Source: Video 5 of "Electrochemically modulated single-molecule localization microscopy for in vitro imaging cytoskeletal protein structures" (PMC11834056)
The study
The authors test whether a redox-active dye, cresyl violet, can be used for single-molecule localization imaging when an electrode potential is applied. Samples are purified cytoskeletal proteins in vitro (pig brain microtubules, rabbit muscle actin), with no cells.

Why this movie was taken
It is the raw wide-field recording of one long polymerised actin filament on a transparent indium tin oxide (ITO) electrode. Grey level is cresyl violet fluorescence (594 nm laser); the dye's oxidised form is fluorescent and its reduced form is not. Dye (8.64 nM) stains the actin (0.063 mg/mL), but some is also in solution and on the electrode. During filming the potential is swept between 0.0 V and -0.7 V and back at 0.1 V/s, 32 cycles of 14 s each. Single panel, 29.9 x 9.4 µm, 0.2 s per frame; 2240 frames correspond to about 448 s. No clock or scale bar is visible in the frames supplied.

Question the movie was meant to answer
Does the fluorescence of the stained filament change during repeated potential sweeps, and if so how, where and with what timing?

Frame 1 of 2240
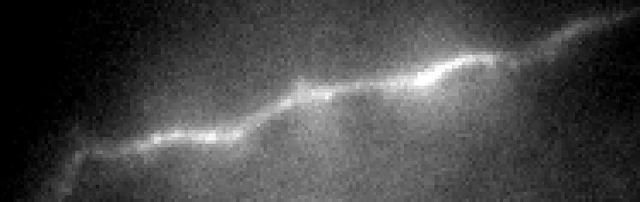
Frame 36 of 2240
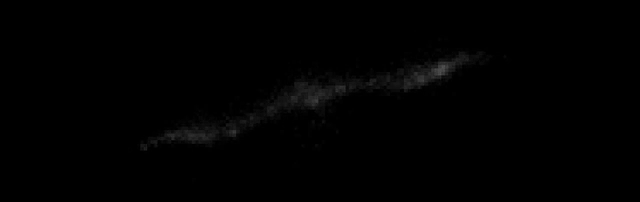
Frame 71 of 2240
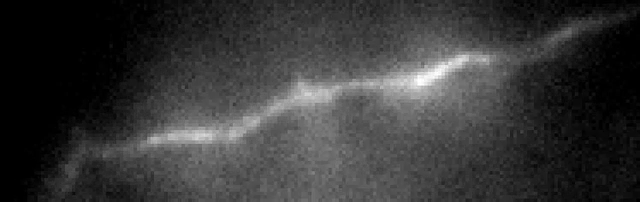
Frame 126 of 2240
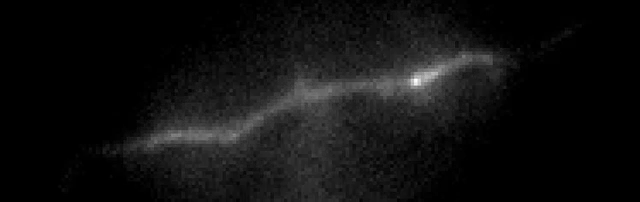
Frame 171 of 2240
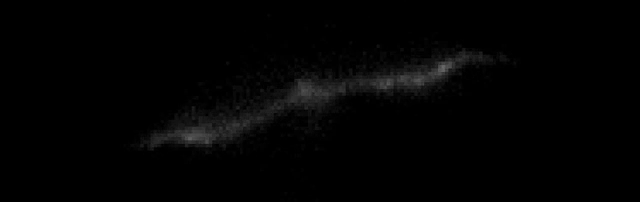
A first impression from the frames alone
Slow tail into the dark state but abrupt escape from it, with constant lag. In every closely sampled cycle the actin keeps dimming for about 2 s after the presumed -0.7 V turn, then jumps to bright within about 1 to 1.5 s. The notes give about 1.6 s for the fall from 50 to 20% and 0.6 s for the rise from 20 to 50%. This asymmetry in shape does not depend on when the sweep began, unlike the apparent 0.2 V hysteresis. Inference: reduction has a slow fraction (dye poorly coupled to ITO, or dye that must exchange with the electrode), while reoxidation may be fast or helped by dissolved oxygen. Proton coupling of the leuco dye could also separate the two steps.

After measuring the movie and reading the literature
Dyed actin darkens slowly, brightens faster each cycle
In one recording of one dyed actin filament, the dye kept dimming for about 2 seconds after the voltage sweep had turned round and came back through the same dim range about twice as fast, in all 31 cycles measured; no other recording yet shows this, and the cause is untested.

Cresyl violet glows when oxidised and is dark when reduced. Here a voltage sweep to -0.7 V and back switches dye on one actin filament off and on, 32 times. The first reader said it goes dark slowly and returns abruptly with constant lag. In this one movie that is right, though less extreme than stated.

Folded on the true cycle of 69.4 file frames, filament brightness takes 1.08 s to fall from 50 to 20% and 0.53 s to rise back; 20 to 5% takes 1.62 s down and 0.53 s up. The fall is slower in 31 of 31 cycles and the minimum comes at 9.1 s, 2 s after the turn. Half-levels fall near -0.49 V going down and -0.30 V coming back, and barely drift. The difference is confined to the lower third of the wave; above it the branches mirror each other.

Display clipping does not create this: the pixels used are rarely black in the trough, extra clipping makes the trace more symmetric, and symmetrised and reversed control traces read as they should. Dimmer pixels look symmetric or reversed, but they are black in the trough.

It does not repeat where it could be tested. The two other modulated actin movies are wholly black in the trough. The one usable independent recording, microtubules in another buffer and pH, falls no more slowly than it rises from 50 to 20%, and only slightly more slowly below that (1.14 against 1.03 s). It does share a late, shallow minimum. So nothing can be said about actin in general.

The cause is untested. Simple electrode kinetics, a lagging electrode, or two populations differing only in rate do not fit well; a ceiling on reduction does (rms 2.4-2.7 grey, about the noise). But a spread of potentials and transfer coefficients fits almost as well (2.8), some fits ran to their bounds, and the best fit caps 71% of the dye, not a small slow fraction. That supports a one-sided limit on reduction and leaves the step unnamed: poor contact within a bundle, a proton step, delayed oxygen depletion or ordinary dispersion. Recovery follows potential, so oxygen alone does not set its timing (inference).

The paper plots intensity only in compressed form, and calls electron transfer of 5.1 uM free dye fast; it blames a residual bright fraction on orientation. Some of that residue may simply be slow to reduce (inference). The nearest opened work, resorufin fluorescence during a CV, describes no such tail in the passages read. Delayed redox switching is ordinary electrochemistry; this is a modest, unreplicated case.

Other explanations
1. Dissolved oxygen re-oxidising the leuco dye, with O2 near the ITO depleted late so that the minimum comes after the turn. For: ambient conditions, sloping cathodic current (Fig 2C). Against: recovery starts near -0.40 V and is half complete at -0.30 V, near the formal potential of -0.331 V, so oxygen alone does not time it. Not tested or modelled; ~25%.
2. Ordinary quasi-reversible electrochemistry with a spread of formal potentials or unequal transfer coefficients. For: rms 2.8 with no ceiling. Not excluded; ~20%.
3. Lagged or distorted potential. For: Fig 2C current takes ~0.1 V to settle after the turn; could add to the constant lag. Against: poorer fit (4.7), and the microtubule recording under the same nominal sweep lacks the asymmetry, though in another buffer. ~5% as sole cause.
4. Clipping, gamma, folding, bleaching. Against: level-matched crossings, added-clip test, reversal control, stability over 31 cycles. <3%.
5. Mixed signals: clipped haze that falls earlier, and persistent single emitters in the trough (residual pattern correlation 0.35 over 0.8 s). Cannot be separated from a slow filament fraction.

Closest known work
Nearest: PMC6115633 (passages opened). Fluorescence during a CV of resorufin, a related dye with a dark reduced form: sharp fall near -0.5 V, constant while negative, rise at -0.5 V on return. Same readout; free dye at 100 uM and pH 10, with no slow tail described in the passages read. Left as new: a one-sided tail, measured on one actin filament.
PMC11834056 (opened): same data; quasi-reversible CV and residual bright fraction, no kinetics of the two branches.
PMC12226343 (passages opened): most fluorophores on cell structures are too far from the electrode for efficient electron transfer, so a mediator and low oxygen are used. Supports the distance idea; no matching asymmetry in the passages read.
PMC13110775 (passages opened): electrochemical switching of cyanine dyes for STORM; different chemistry.
PMC9007413 (abstract only): nanoscale electron transfer at ITO.
Refs 19, 20 and 25 (earlier cresyl violet single-molecule work) did not appear in the searches and were not read; they could already contain this.

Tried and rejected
Folding at 70 frames (smeared) replaced by 69.4. Pooled dim pixels and haze: clipped, so their symmetric or reversed shape is uninformative, but it is reported. S4/S6 as replicates: black even in the brightest pixels at the trough. S2 per-cycle period fit failed on noise, so S1's period was used; S2's low-level times remain noisy. Tail fit on 7-9.2 s alone has very wide errors. Searches on asymmetric leuco-dye kinetics, single-molecule CV and electrofluorochromic response times gave nothing matching.

